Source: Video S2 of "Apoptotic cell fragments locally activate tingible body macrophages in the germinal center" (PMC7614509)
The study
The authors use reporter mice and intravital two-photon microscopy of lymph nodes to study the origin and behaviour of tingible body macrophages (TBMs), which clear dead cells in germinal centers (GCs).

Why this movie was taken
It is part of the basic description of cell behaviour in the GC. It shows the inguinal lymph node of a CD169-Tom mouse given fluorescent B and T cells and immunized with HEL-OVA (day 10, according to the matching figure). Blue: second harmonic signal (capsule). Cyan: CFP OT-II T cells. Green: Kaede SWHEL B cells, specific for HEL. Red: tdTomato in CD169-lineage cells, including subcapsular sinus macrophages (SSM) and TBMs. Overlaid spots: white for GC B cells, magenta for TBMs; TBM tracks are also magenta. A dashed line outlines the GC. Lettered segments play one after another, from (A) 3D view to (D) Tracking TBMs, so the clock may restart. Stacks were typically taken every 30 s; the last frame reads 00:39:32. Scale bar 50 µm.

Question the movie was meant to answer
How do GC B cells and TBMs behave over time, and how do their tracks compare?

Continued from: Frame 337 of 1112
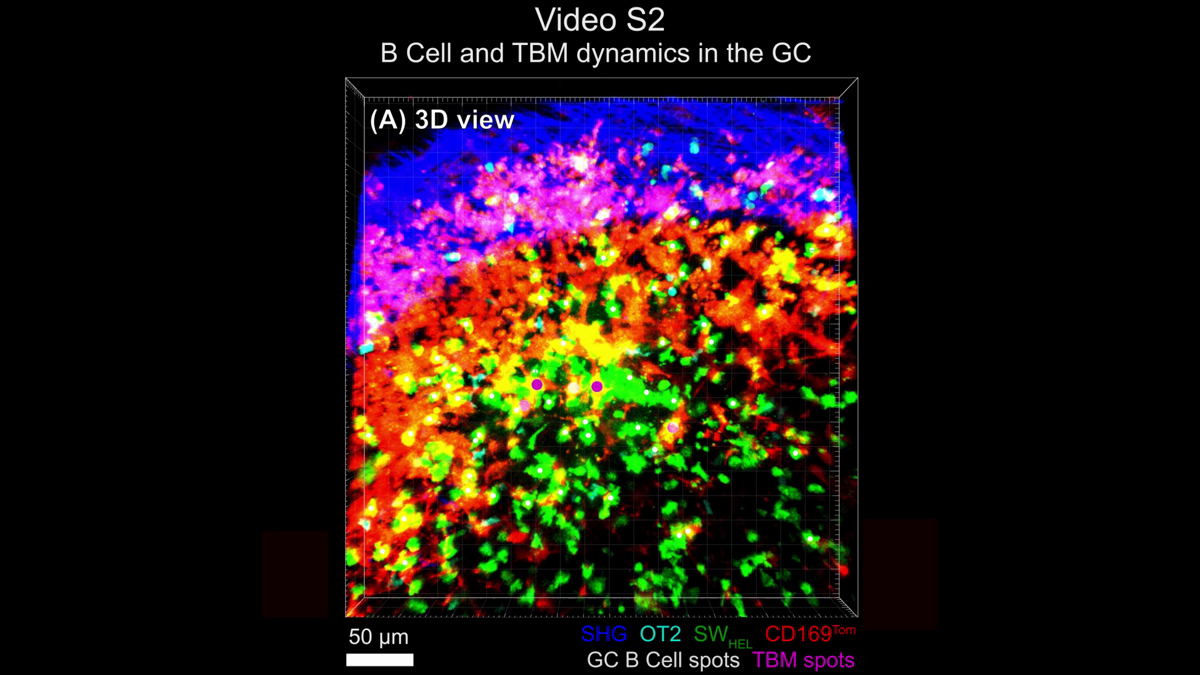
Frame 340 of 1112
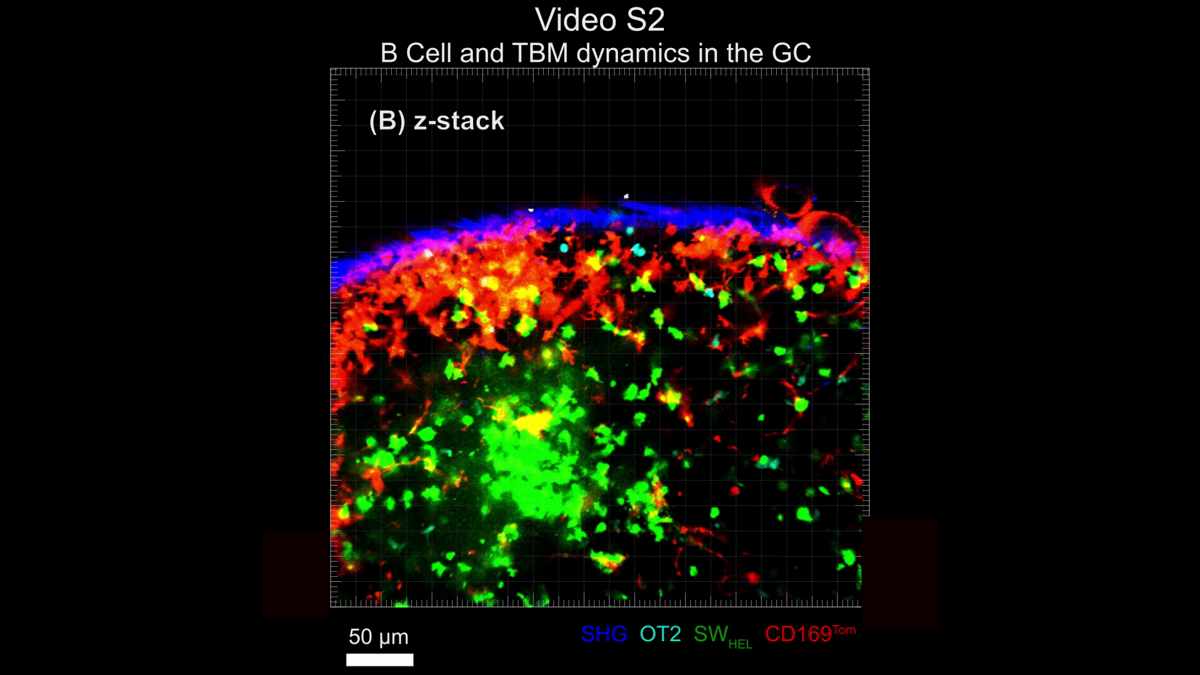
The germinal center's cells have not had time to act: the movie has switched from the whole volume to what appears to be a single optical section, so the macrophages that vanished were not lost. With less depth stacking, the capsule narrows to a thin rim over a thick, uneven band of CD169-lineage macrophages. Below it, most Kaede-labelled B cells lie clear of tdTomato, confirming that most of the earlier overlap came from projection.

B cells pack into a dense core roughly 75 by 100 µm, probably the GC center, with separate B cells around it. A compact patch at the core's edge carries both Kaede and tdTomato within this one section. That makes a TBM touching or containing B cell material more plausible, though bright neighbours could still blur together, and no TBM markers are shown to identify it.

Thin tdTomato-positive processes persist deeper in even within one section, so many of these arms are real extensions, which could widen a macrophage's reach.

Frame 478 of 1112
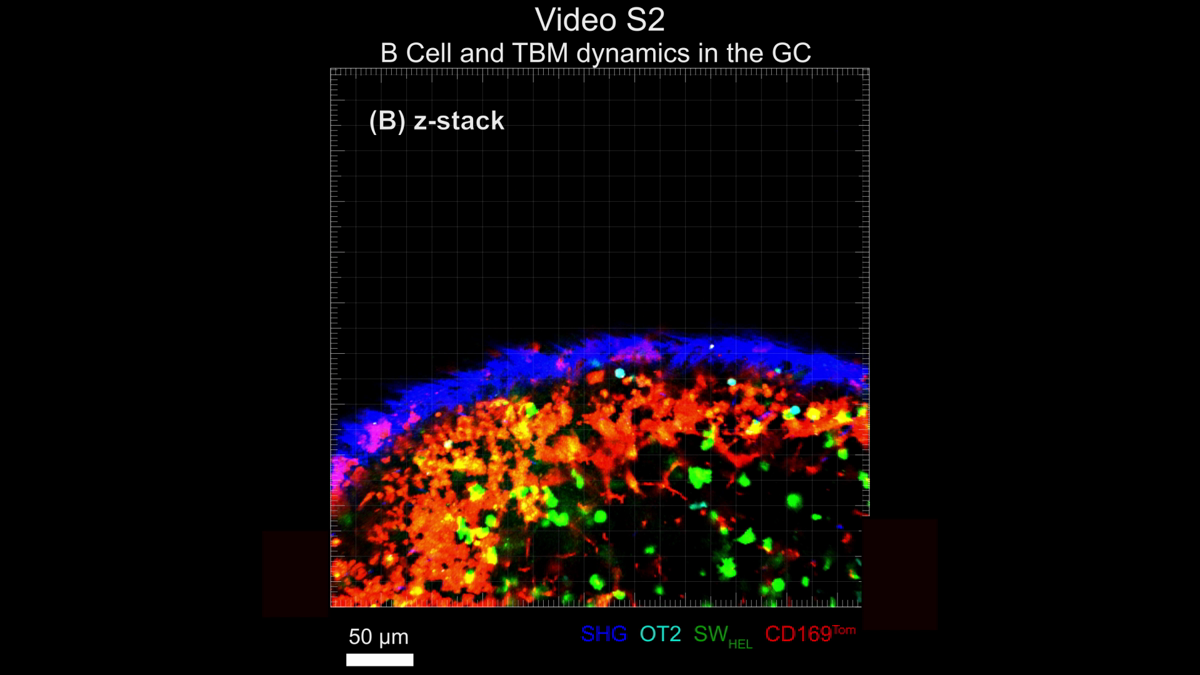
The germinal center's cells still show no movement of their own; the optical section climbs from the follicle toward the capsule. The dense Kaede-positive core shrinks and fades within the first half of the climb, leaving separate B cells and a faint haze, probably out-of-focus light, while the CD169-lineage macrophages broaden from a band into a sheet. The B cells have not dispersed, nor have macrophages invaded: the section has left the GC.

The compact Kaede- and tdTomato-positive patch at the core's edge persists through several levels, narrowing into a body with tdTomato-positive arms. A second, elongated double-positive body appears across the core. Both look like TBMs holding or touching B cell material, though only the arms are clearly the macrophage's own.

Higher up, the sheet is pierced by roughly lymphocyte-sized gaps, probably filled by unlabelled cells. Some Kaede-positive B cells lie against or within it, where such macrophages are known to present antigen, so overlap here need not mean corpse clearance.

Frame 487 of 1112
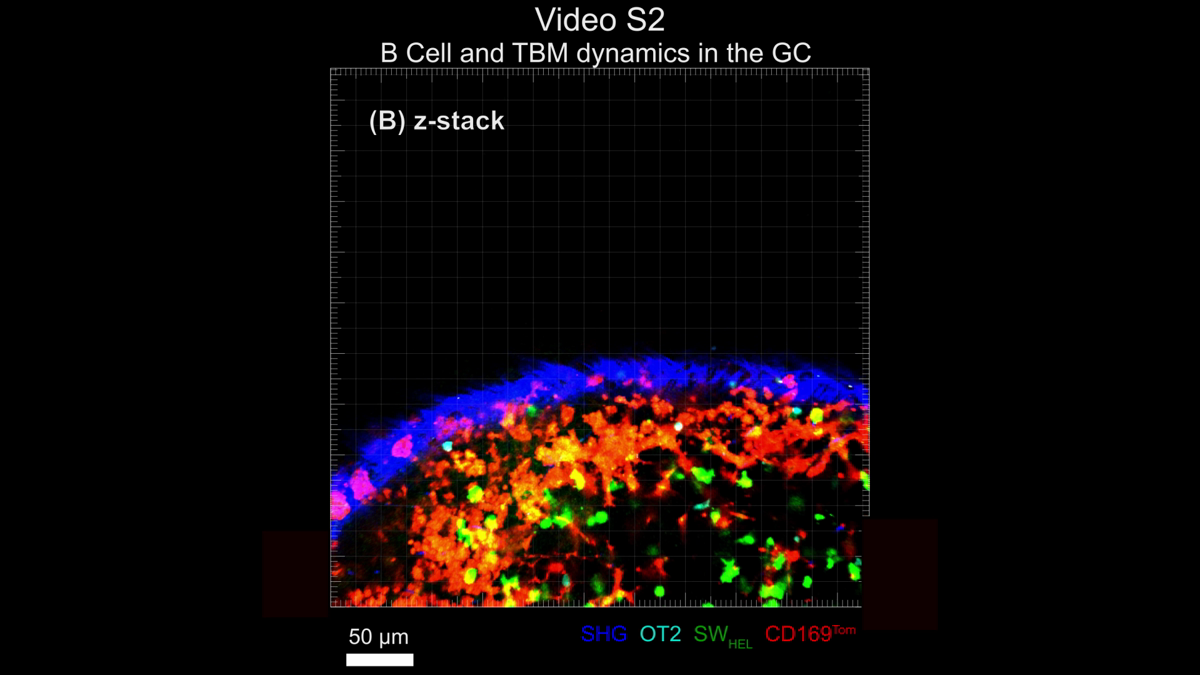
The cells again show no movement of their own; the section climbs a little further, so the inward shift of the capsule reflects the node's curvature. The CD169-lineage sheet pulls away from the collagen along one flank, leaving a dim strip with only scattered tdTomato-positive pieces and a T cell near its edge. This strip is probably subcapsular sinus, where lymph passes over the macrophages, though the oblique cut would exaggerate its width. Some openings I attributed to unlabelled cells could therefore be sinus space instead.

Rounded tdTomato-positive bodies become clearer within the collagen signal, so some CD169-lineage cells probably lie in the capsule or against its inner face, apart from both the sheet and the GC.

Several Kaede-positive B cells stay embedded in the sheet across these levels, favouring real contact over chance alignment, but not showing antigen transfer. On the follicle side, thin tdTomato-positive processes form an open mesh around unlabelled spaces, suggesting that reach through arms is not unique to marked TBMs.

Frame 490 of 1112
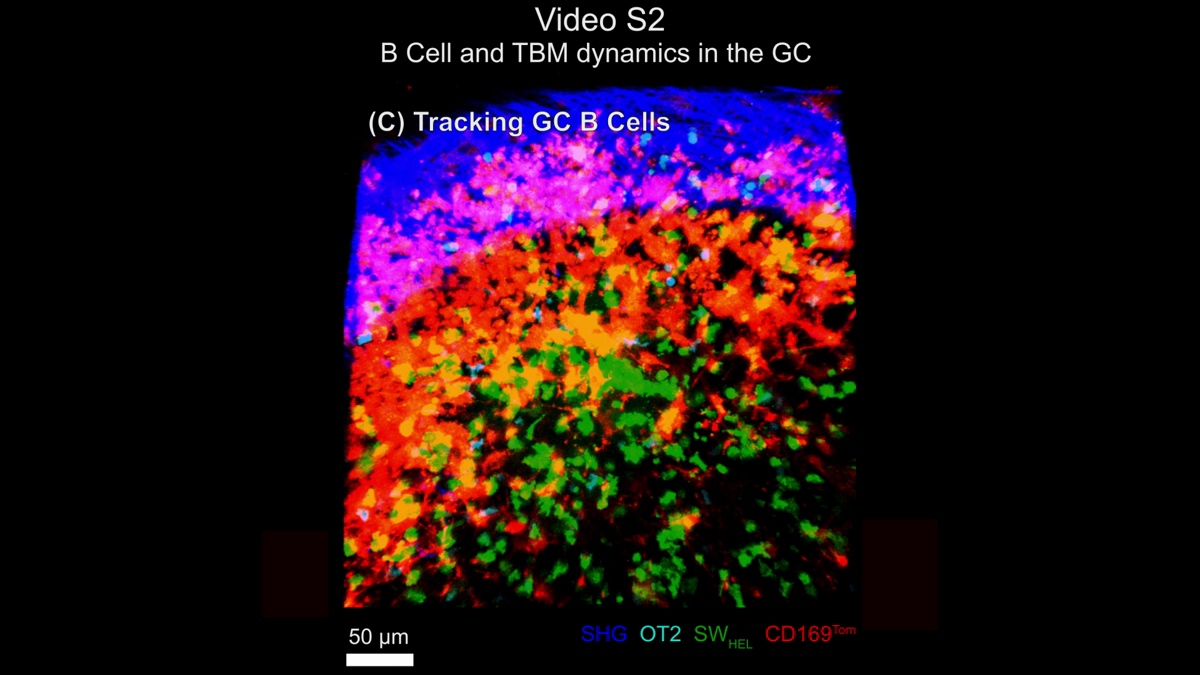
The germinal center's cells have not visibly acted: the movie returns from one section to the projected volume to begin B cell tracking, so the apparent influx of B cells and macrophages is only restored depth. The wide overlap of collagen and tdTomato is likewise the macrophage sheet seen through the curving capsule, not macrophages entering it.

The dense Kaede-positive core is back below the sheet, with separate B cells spread widely around it. Across the core, the elongated body carrying both Kaede and tdTomato lies clear of the sheet, which favors a TBM touching or containing B cell material, though stacked cells remain possible. A few B cells look drawn out, as crawling lymphocytes often do, but shape alone does not show motion.

In other work, GC B cells make a persistent random walk, turning every minute or two, and a mean speed near 7.5 µm per minute is used to model them (PMC5165234). With stacks taken every 20-30 s, a step of a few micrometers would usually be less than a cell's width, so individual B cells should be traceable except where the core packs them together.

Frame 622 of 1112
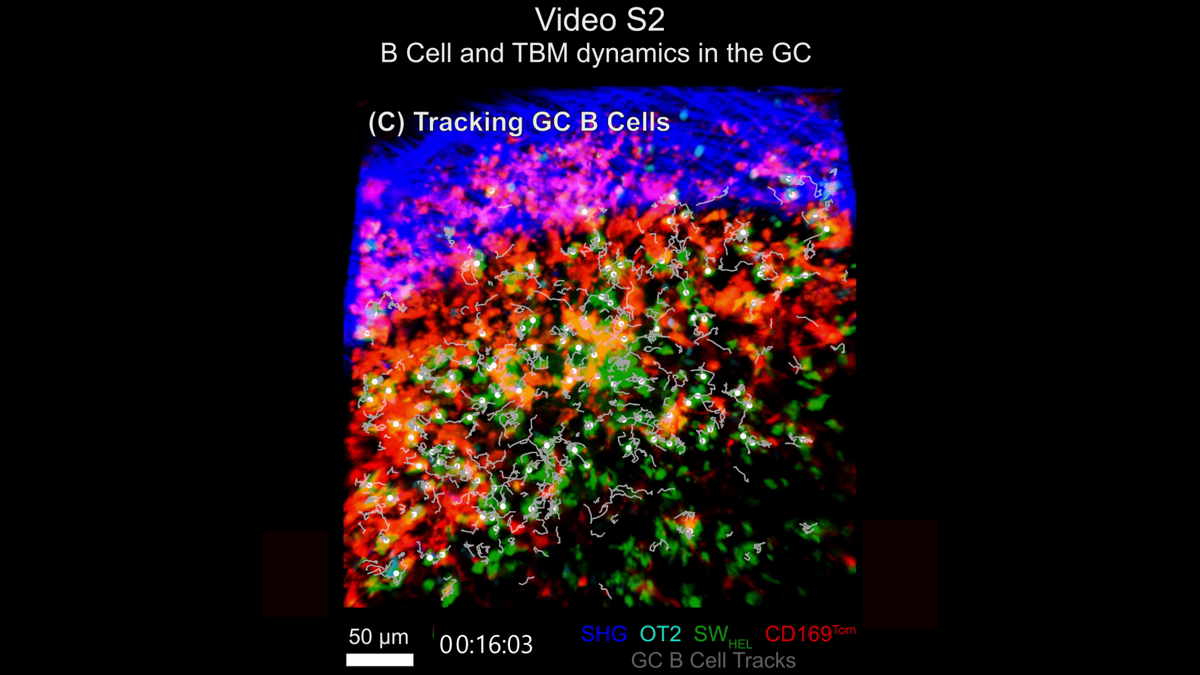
The germinal center is now seen in real time. Over about 16 minutes its B cells crawl and keep changing position, while the tissue around them largely holds its layout. Their paths bend, double back and cross without a shared direction: most that can be separated span only about 5-25 µm, and the longest reach roughly 30-40 µm. This fits the random walk reported for GC B cells (PMC5165234) and looks like local searching, probably for antigen and T cell help, rather than directed migration. Whole paths are drawn from the start, so they show where cells go during the recording, not only where they have been.

The Kaede-rich core persists while marked B cells change place around it, so its position can outlast that of individual cells. The elongated double-positive body across the core also stays put. Its lasting Kaede overlap favours ingested material or a held B cell over passing contact, although marked B cells and tracks crowd it. If it is a TBM, wandering B cells could bring potential corpses within its reach. No engulfment is resolved, and TBM tracks are still needed.

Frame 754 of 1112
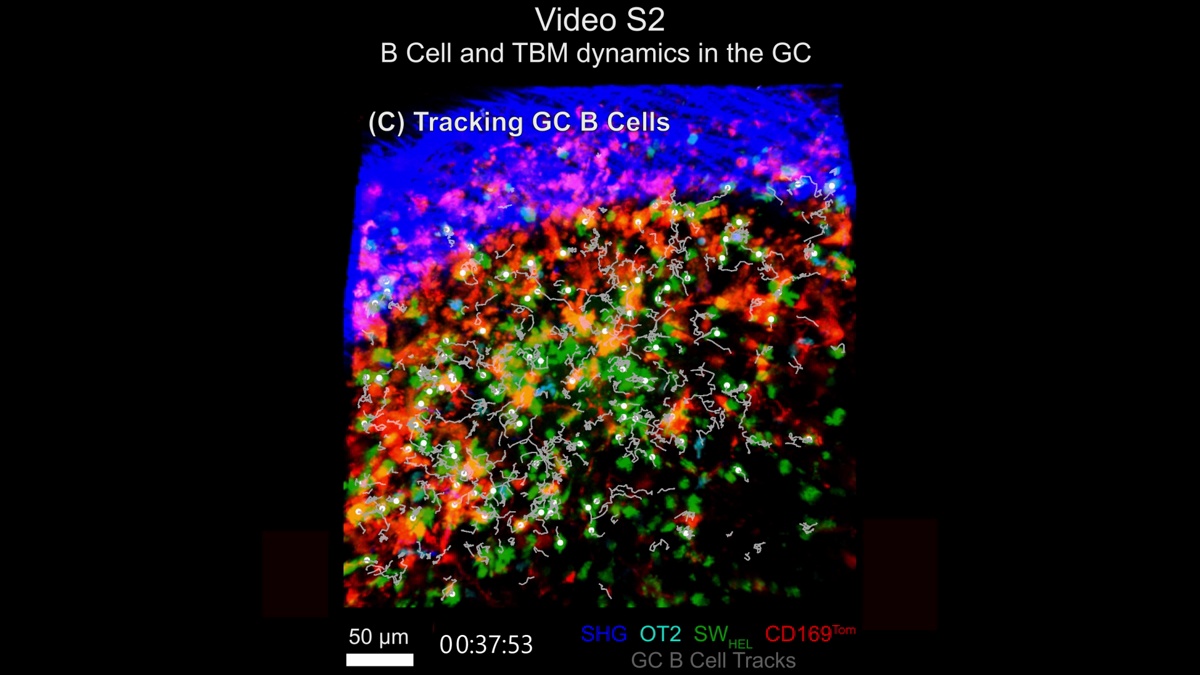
The germinal center's B cells keep wandering for another 22 minutes without a shared direction, and most marked cells have moved or been replaced. By contrast, the main bodies carrying both Kaede and tdTomato, including the elongated one across the core, hold their places and only change outline. If these are TBMs, the B cells move past them while they stay put. Kaede overlap lasting nearly 38 minutes favours retained B cell material over a passing contact, although a succession of touching cells could look similar.

OT-II T cells now become more evident inside the GC. From about 30 minutes, elongated CFP-positive cells appear and shift position among the core's B cells, as helper T cells scanning for antigen-presenting B cells would. No lasting T-B pair is resolved.

The B cell population does not expand: Kaede covers about the same share of the tissue throughout. More of it simply lies clear of tdTomato, which dims steadily along the capsule side. Slow drift in depth or photobleaching could cause this, and the movie does not separate them from real thinning of the macrophage sheet.

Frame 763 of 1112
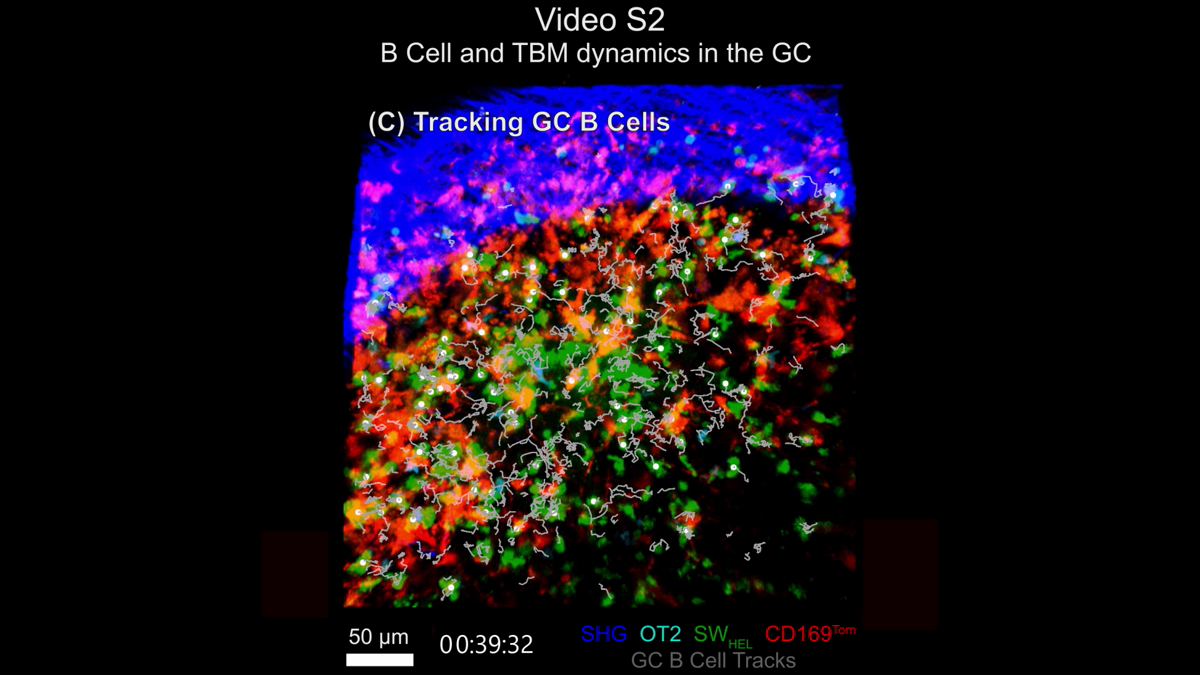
The germinal center ends this recording still at work: over its last 100 seconds its lymphocytes take short steps while the likely TBMs stay put. Marked B cells that can be followed mostly shift by less than about one cell diameter, with no common direction. The clearest mover is an OT-II T cell in the core, which starts drawn out, becomes compact, then stretches again after shifting roughly 14 µm among the Kaede-labelled B cells. That fits a helper T cell probing neighbours with changing protrusions. It settles on no identifiable partner, so no delivery of help can be claimed.

The main Kaede- and tdTomato-positive bodies keep their places, one of them close to that moving T cell, so whole-tissue drift cannot explain its movement. Fewer B cells carry markers at the end, but Kaede persists where many were, so this reflects ended tracks rather than cell death.

The clock advances about 20 seconds per stack.

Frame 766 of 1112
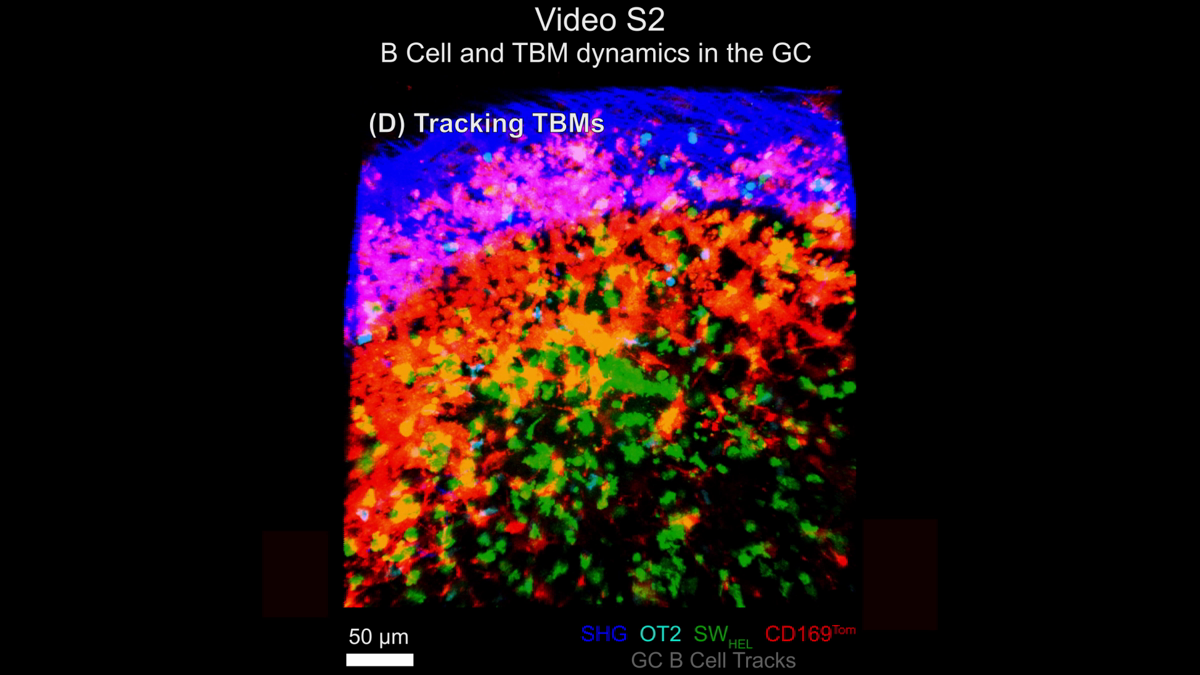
The germinal center has not rebuilt its macrophage sheet in an instant. The movie appears to restart from its first time point for TBM tracking, although no clock shows, so this jump is useful mainly as a comparison of the tissue about 40 minutes apart.

The elongated body carrying both Kaede and tdTomato across the core occupies nearly the same place at both ends, within roughly 5 µm, and another deeper in the follicle also matches. The individual B cells around them are arranged differently. If these bodies are TBMs, they stayed anchored while lymphocytes turned over around them, probably meeting corpses locally rather than travelling to them. Endpoints alone cannot exclude excursions and returns, and no TBM is marked yet.

The CD169-lineage sheet is much denser at the start, and the elongated OT-II cell that later moves through the core is not evident. Mean tdTomato in the sheet is nearly twice as high here as at the end, whereas Kaede and the collagen signal are nearly equal. Photobleaching could produce that, as could drift in depth, so the difference should not be read as macrophage loss.

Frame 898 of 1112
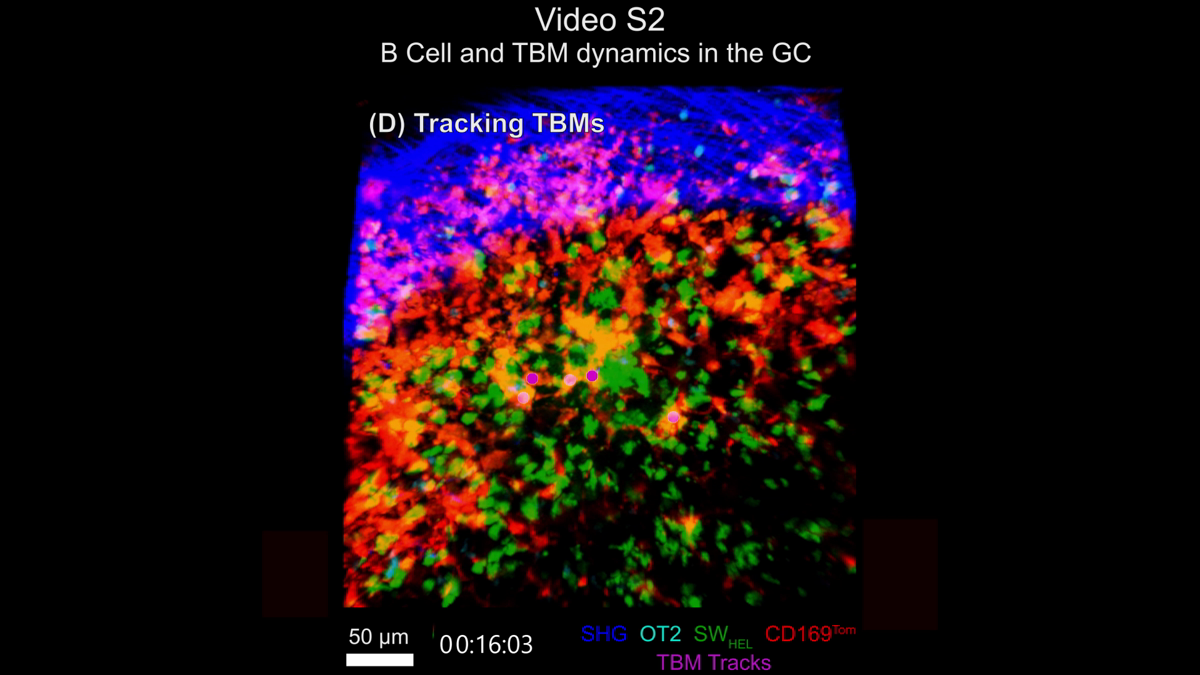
The germinal center's TBMs hold their ground while the lymphocytes rearrange around them. Over about 16 minutes, all five marked TBMs finish within about 3 µm of where their markers first appear, while neighbouring Kaede-labelled B cells change position and pattern. The TBM bordering the dense B cell core makes the clearest excursions, its marker jumping about 5 µm toward the capsule and back more than once between roughly 10 and 14 minutes. Its neighbours do not follow, so whole-tissue drift cannot explain this; because some jumps reverse within a stack or two, a changing outline that moves the marked center is likelier than migration.

The elongated double-positive body across the core now carries a TBM marker, confirming the authors count it as one. Its projection toward the capsule and the thin tdTomato-positive strand to its branched neighbour are there from the start and persist, so these arms look as stable as the body. The share of the body that also shows Kaede rises from about 45% to 60%, partly as B cells crowd it, but no corpse capture is resolved.

The large double-positive patch at the core's edge carries no TBM marker, so its identity stays open.

